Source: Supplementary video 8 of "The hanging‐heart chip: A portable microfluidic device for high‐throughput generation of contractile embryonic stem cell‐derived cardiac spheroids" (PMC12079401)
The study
The authors grow mouse embryonic stem cells (D3 line) as embryoid bodies, let them differentiate towards heart muscle in 3D culture for up to 15 days in medium without LIF, and compare three culture methods: their own microfluidic hanging-drop chip, traditional hanging drops, and low-attachment 96-well plates.

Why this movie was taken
It is the example for the traditional hanging-drop method (600 cells seeded in a 20 µl drop, medium changed by hand every 2 or 3 days). One spheroid is seen in a single panel that looks like transmitted light, with a pink background and black side borders; no fluorescent marker is described for it. No drug treatment is mentioned. The culture day is not stated; the comparison was scored on days 8 to 15. The methods give 25 frames per second for spheroid recordings; the file has 101 frames. No clock or scale bar is visible in the first and last frames.

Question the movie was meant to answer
Does a spheroid cultured this way show any movement during the recording, and if so, where and in what pattern over time?

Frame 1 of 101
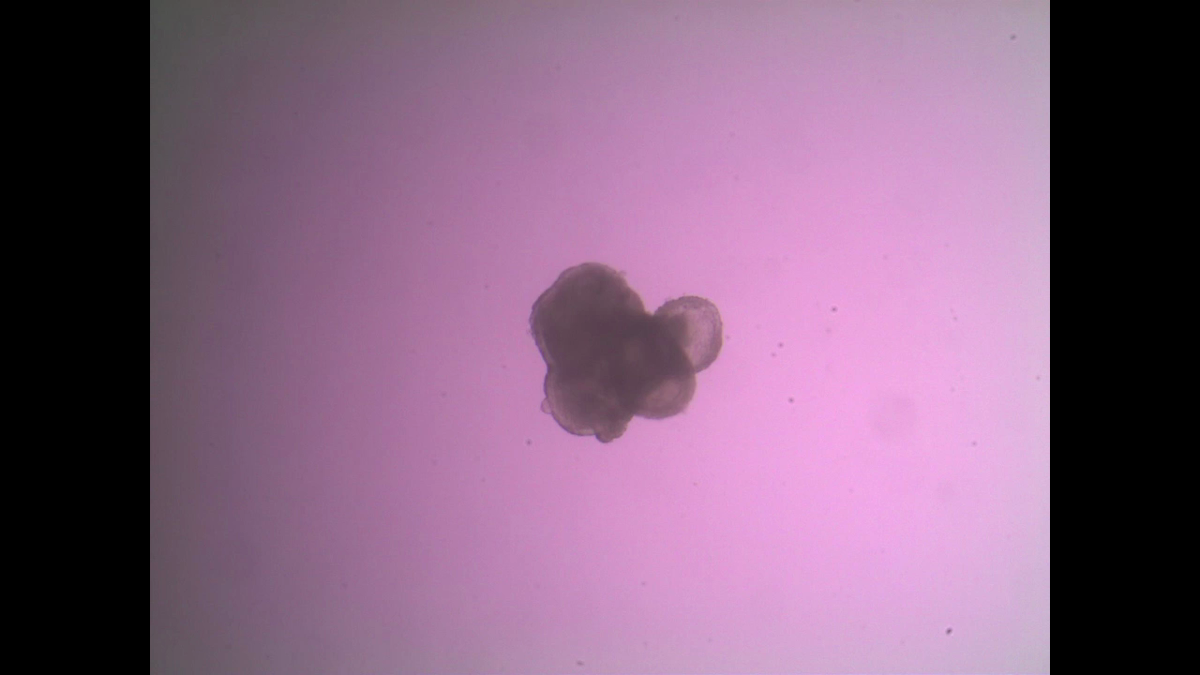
This embryoid body began as several hundred mouse embryonic stem cells that gathered at the bottom of a hanging drop and stuck together, largely through E-cadherin. Without LIF, such cells leave pluripotency and form derivatives of all three germ layers; in other embryoid bodies, some mesoderm becomes cardiomyocytes. These cells fire spontaneously: membrane pacemaker currents and calcium release from the sarcoplasmic reticulum trigger action potentials, calcium enters and binds troponin, and sarcomeres shorten. Gap junctions spread excitation, so a connected patch twitches as a unit and tugs on passive neighbours. The recording, about 4 s at the stated 25 frames per second, is long enough to catch beating at typical rates, but far too short for growth or migration to reshape the tissue.

The body has already outgrown a simple sphere. Several rounded lobes join around a dense core that blocks transmitted light because tissue there is thick. One side lobe is much clearer inside a thin wall, probably a fluid-filled cyst lined by epithelium, perhaps endoderm-like; a neighbouring lobe is also paler. The smooth, continuous margin suggests an intact surface layer. Cardiomyocytes cannot be identified by shape here, and one frame cannot reveal contraction; rhythmic, local displacement would be the evidence.

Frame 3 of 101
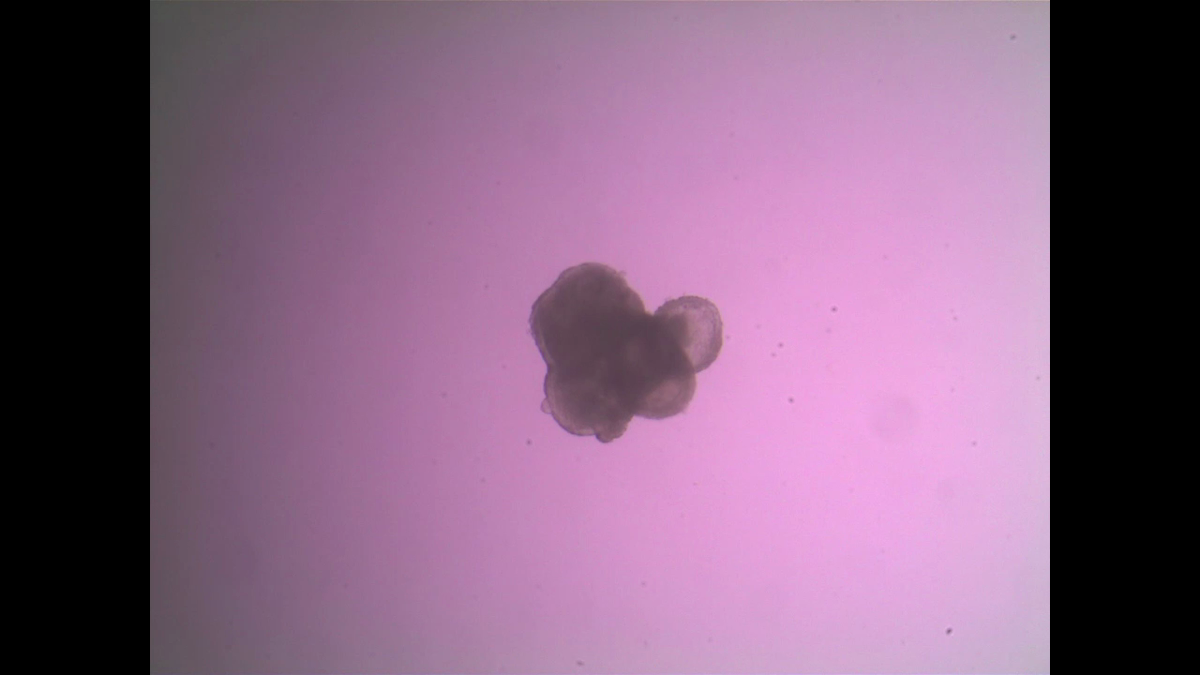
The embryoid body holds still over these roughly 80 ms: the dense core, the thin-walled clear lobe, its paler neighbour and the small buds on the margin keep their outlines and their spacing. No patch of tissue visibly shortens or pulls on the lobes beside it.

This says little yet about whether cardiomyocytes are present. In other mouse embryoid bodies, a contraction and relaxation usually take a few hundred milliseconds, with quiet gaps between beats that can last longer. The interval could therefore fall within diastole, when calcium has been pumped back into the sarcoplasmic reticulum and sarcomeres are relaxed while pacemaker currents slowly depolarise the membrane. Equally, the body may contain no beating tissue, or a patch too small or too deep in the opaque core to move the edge visibly. For now these frames serve as a resting reference shape.

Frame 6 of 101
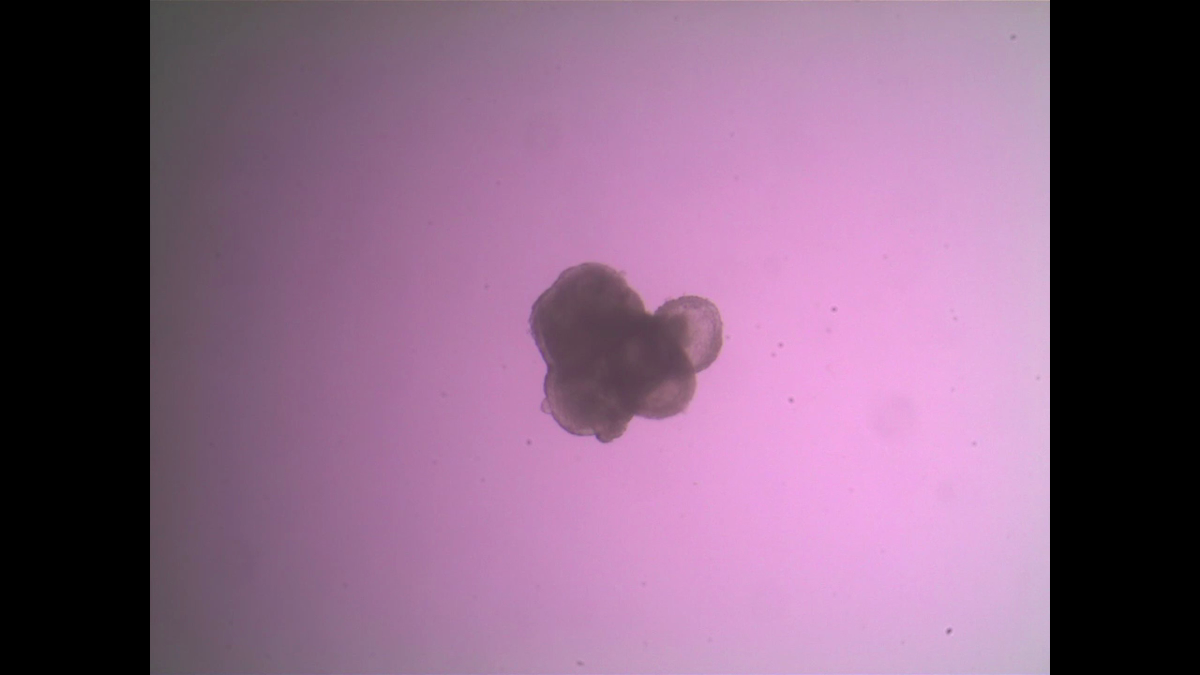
The embryoid body stays mechanically quiet for another 120 ms or so, making about 200 ms of stillness since the recording began. The dense core, the joins between lobes and the small marginal buds hold their positions, and the clear lobe keeps both its curvature and its attachment to the core.

That lobe is a useful gauge: if it is a fluid-filled cyst, as suspected, its thin wall should yield easily when muscle at its base shortens, so its stillness argues against a strong twitch next to it in this interval. In other beating embryoid bodies, the shortening phase often takes only about 100 ms, so a vigorous contraction starting here should have begun to show. A pause between beats still fits, as does tissue without working cardiomyocytes or with a weak, buried patch; 200 ms cannot separate these.

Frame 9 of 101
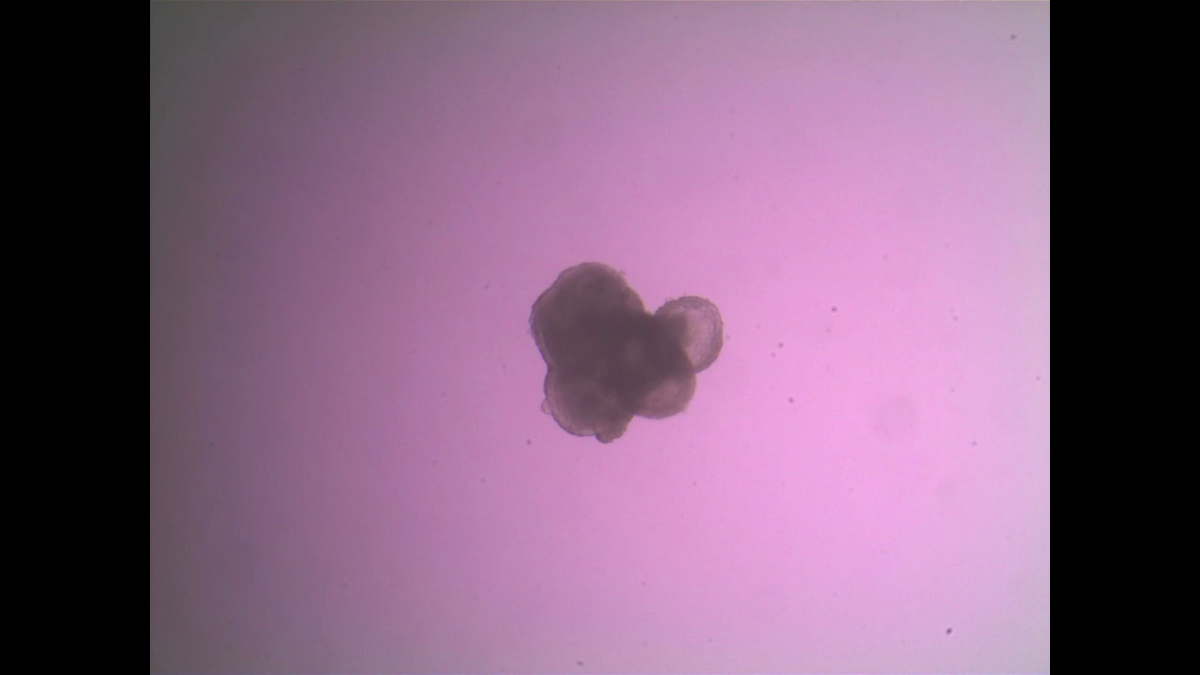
The embryoid body may be starting to tighten, at the limit of what can be detected. The cleft between the large opaque lobe and the budded lower lobe edges inward while the margin of the paler lobe, on the opposite flank, edges in toward it, so the waist between them narrows by about 0.2% of its width. The far margins of the large and lower lobes ease outward by a similar amount. Nothing this small is convincing alone, but opposite flanks approaching each other means a change of shape, not a drift of the whole body.

If cardiomyocytes are responsible, calcium is probably just rising and the sarcomeres are taking up slack in the tissue around them. A vigorous twitch would have moved much further within these 120 ms or so. The dark specks beside the body cannot report flow in the medium, because most are dirt on the optics.

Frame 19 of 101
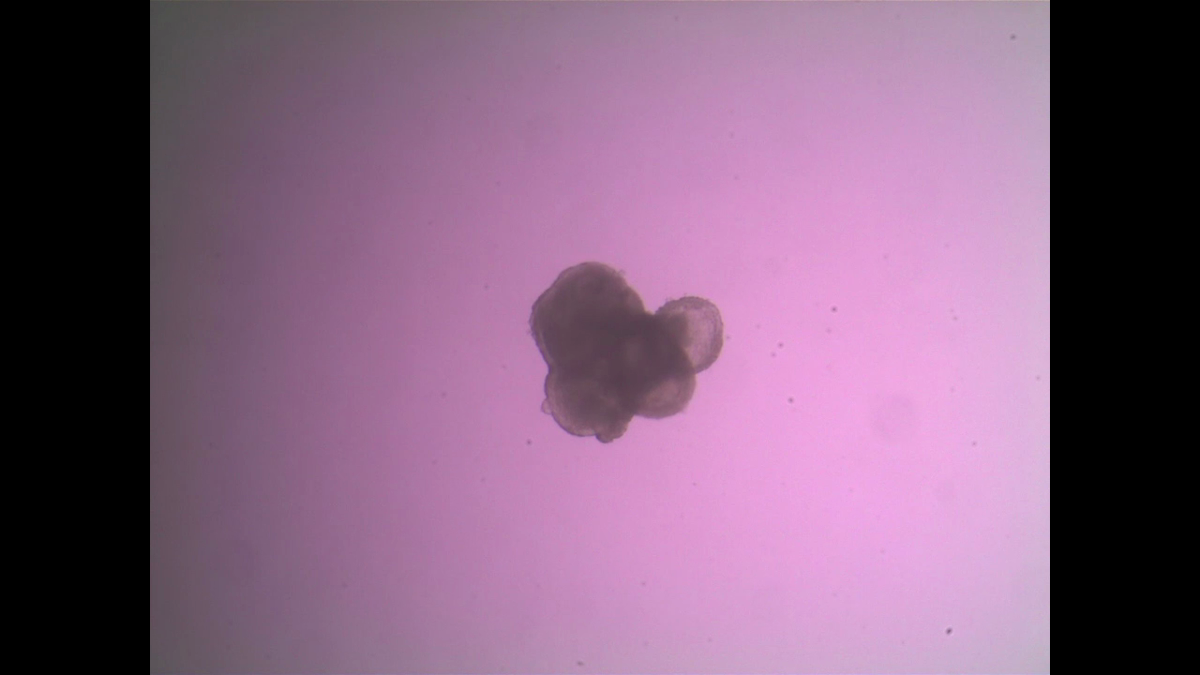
The embryoid body contracts across its waist during this interval of about 400 ms. The cleft between the large opaque lobe and the budded lower lobe draws inward, the margin of the paler lobe comes toward it from the other flank, and the waist is now about 1% narrower than at the start. The ends of the large lobe and the lower lobe bulge outward and the upper wall of the clear lobe is drawn in. Tissue is nearly incompressible, so shortening across the waist pushes material toward the ends.

This pattern suggests active shortening inside or around the dense core: a body swaying in its drop would shift all its margins the same way. Cardiomyocytes are the likely source, though nothing here labels them. The pull is unusually gentle, building over hundreds of milliseconds, whereas single cardiomyocytes from human embryonic stem cells complete a beat in about 0.2 s (PMC3356329). Immature calcium handling, a few cells pulling on much passive tissue, or cooling on the microscope could all slow it.

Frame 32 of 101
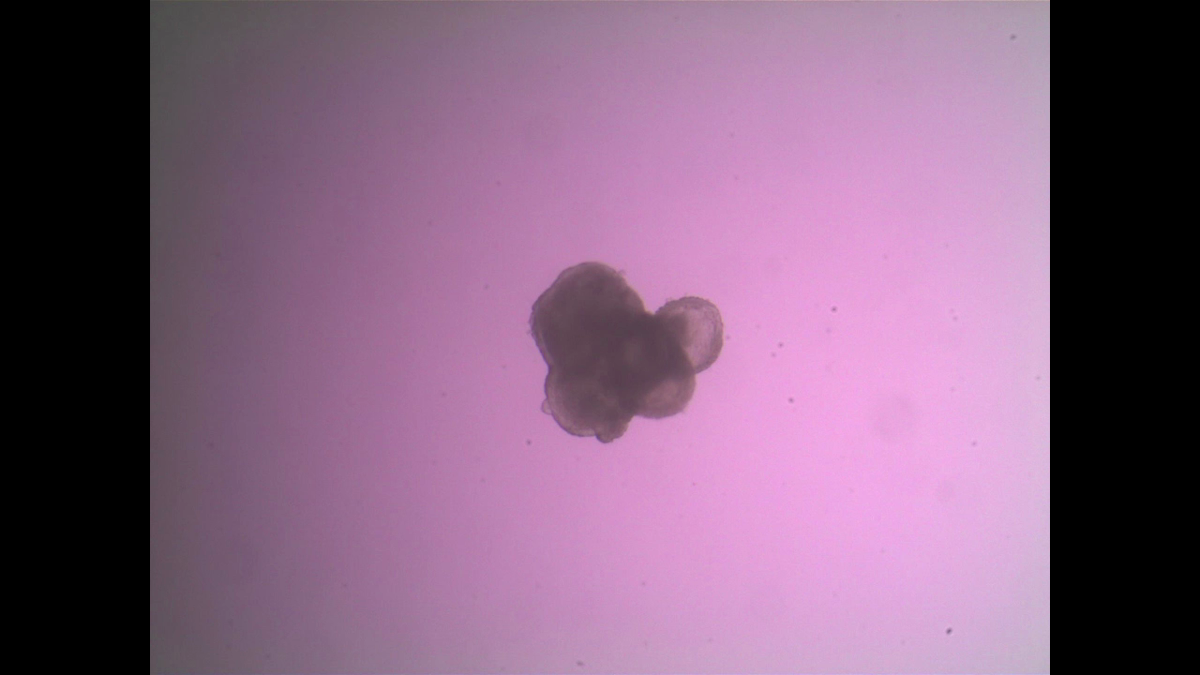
The contraction reaches its peak early in this interval, about 0.9 s into the recording, and the embryoid body then holds most of it. The cleft between the large opaque lobe and the lower lobe draws in slightly further and the waist is at its narrowest, about 1.1% below its starting width; the wall of the cleft then begins to creep back. The ends of the large and lower lobes remain pushed out.

A hold of several hundred milliseconds is long for a single cardiac twitch. It would fit slow removal of calcium into a sparse sarcoplasmic reticulum, a feature of immature cardiomyocytes, or several groups of cells firing slightly out of step so that their pulls overlap. Slow elastic recoil of the passive tissue may add to it. Without a calcium or voltage reporter the movie cannot choose between these, and a contractile cell type other than cardiomyocytes is not excluded.

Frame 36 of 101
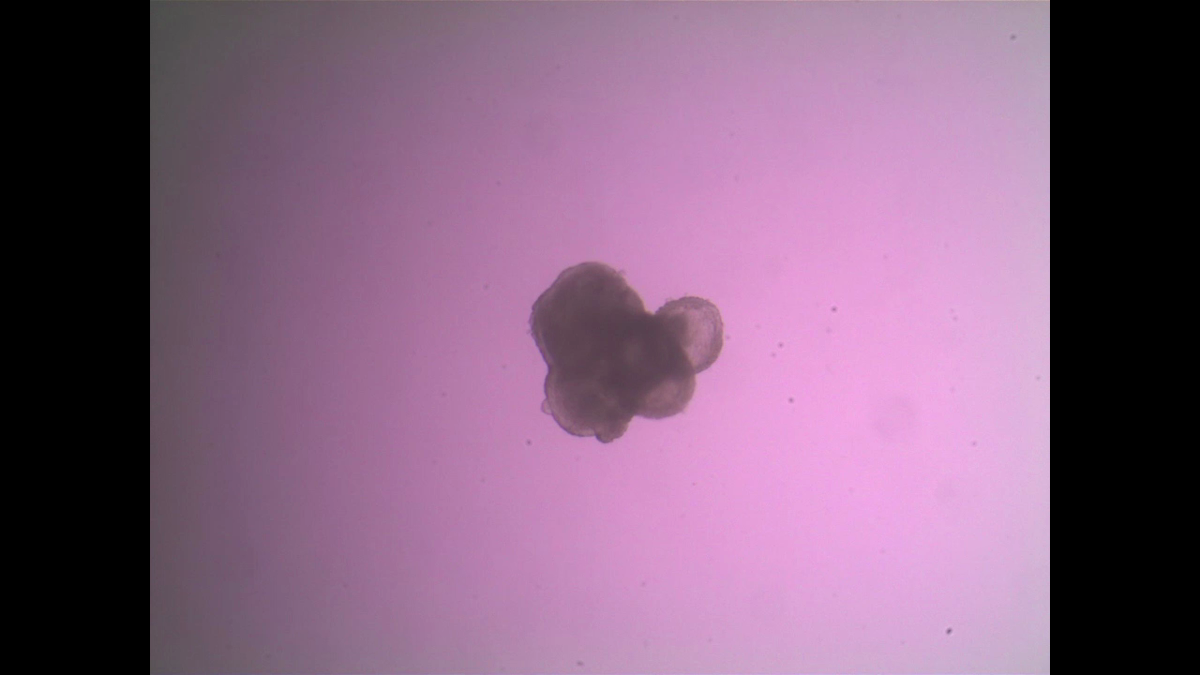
The embryoid body is relaxing. Within these 160 ms or so the cleft between the large opaque lobe and the lower lobe moves outward, among the fastest parts of its return, and the waist regains about 0.2% of its width. The margins of the clear and paler lobes follow less clearly.

Relaxation implies that the pulling cells are releasing: in cardiomyocytes, calcium would be pumped back into the sarcoplasmic reticulum and out across the membrane, cross-bridges would detach, and the stretched passive tissue would spring back. The recoil starts at the cleft, which also moved most during the shortening, so the active tissue or its softest attachment probably lies close to it.

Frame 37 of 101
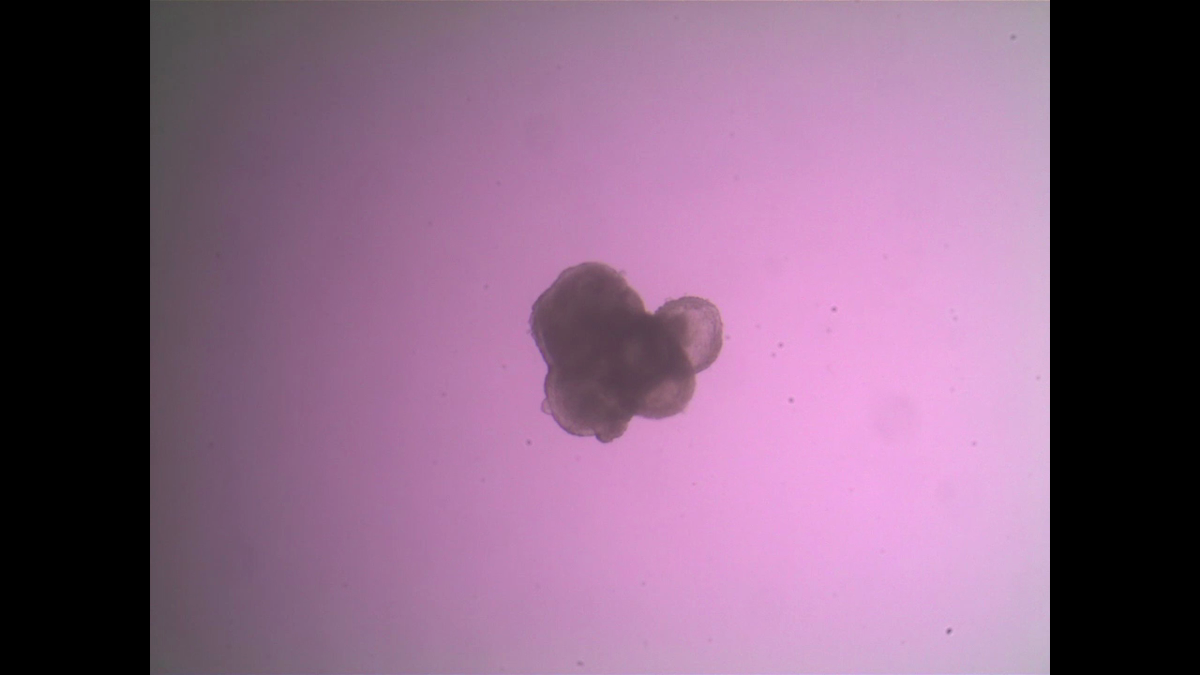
The embryoid body continues to relax, but this single 40 ms step is too short to show it convincingly: the cleft beside the large opaque lobe shifts outward by only a few hundredths of a percent of the waist width, in the same direction as before. No fresh shortening begins.

From the first tightening, the cleft has taken about a second to draw in and come back to roughly halfway. That is several times longer than a vigorous cardiac twitch, so any muscle here is acting slowly or out of step.

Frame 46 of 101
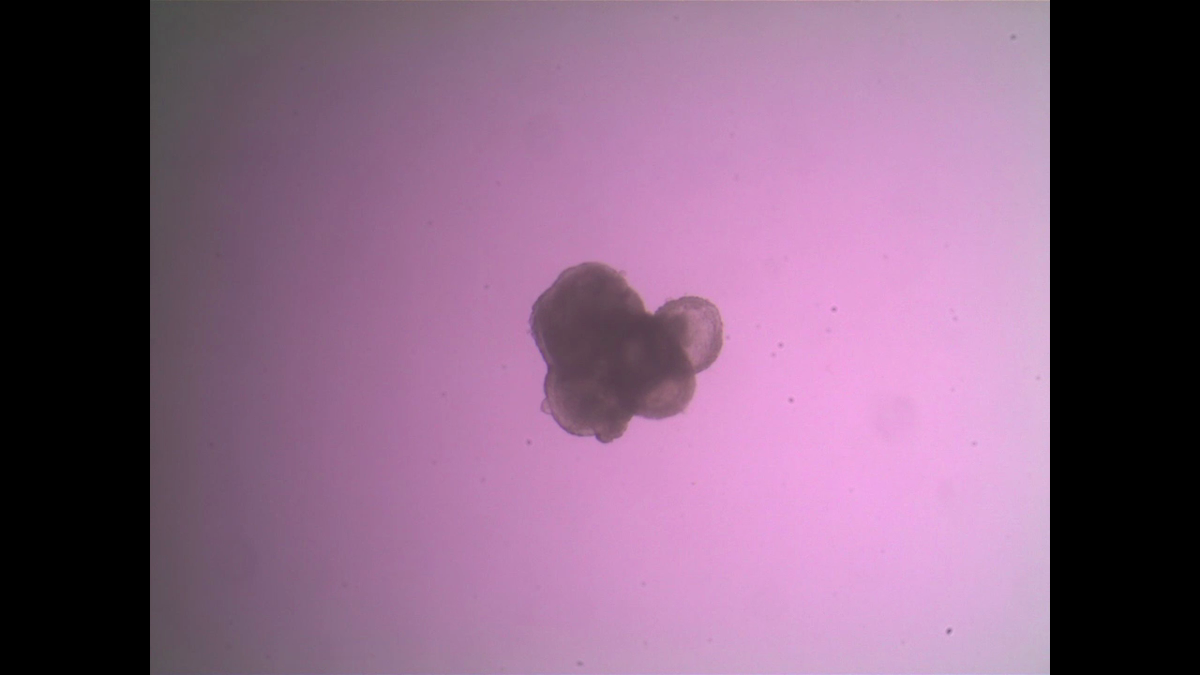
The embryoid body relaxes further over these 360 ms or so. The cleft between the large opaque lobe and the lower lobe moves outward, the margin of the paler lobe moves away from it, and the waist regains about 0.5% of its width, while the bulged ends of the large and lower lobes settle back. The shortening is therefore being undone along the same lines on which it arose.

That reversibility separates it from growth, migration or cyst swelling, which would leave a lasting change over far longer times. It fits a contract-and-release cycle such as that of cardiomyocytes, with passive tissue storing the strain and giving it back. A single cycle cannot yet show whether a pacemaker is repeating it.

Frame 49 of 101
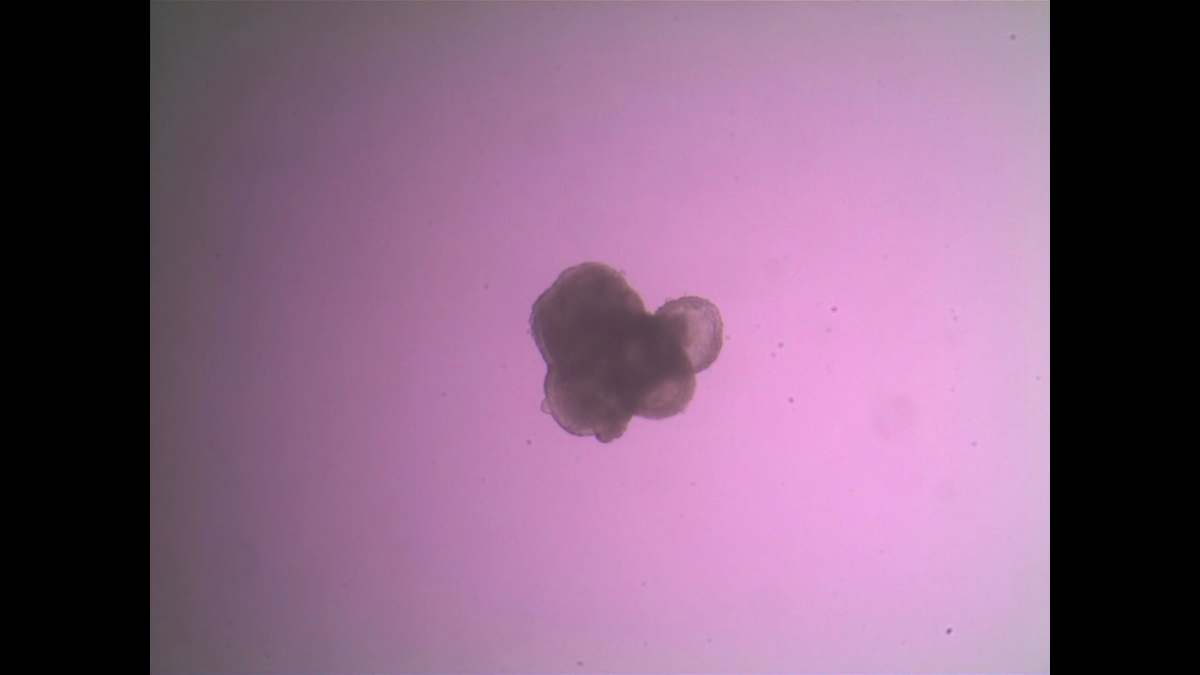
The embryoid body is still easing back toward its relaxed shape, more slowly now. Over these 120 ms or so the cleft opens by about another 0.1% of the waist width, and the ends of the large and lower lobes retreat slightly. The clear lobe hardly changes.

A slowing return is what a viscoelastic tissue would do once its muscle has let go: most of the recoil comes early and the remainder follows as cells and matrix flow back. If cardiomyocytes drive the cycle, this would be their diastole, with pacemaker currents again bringing the membrane toward threshold.

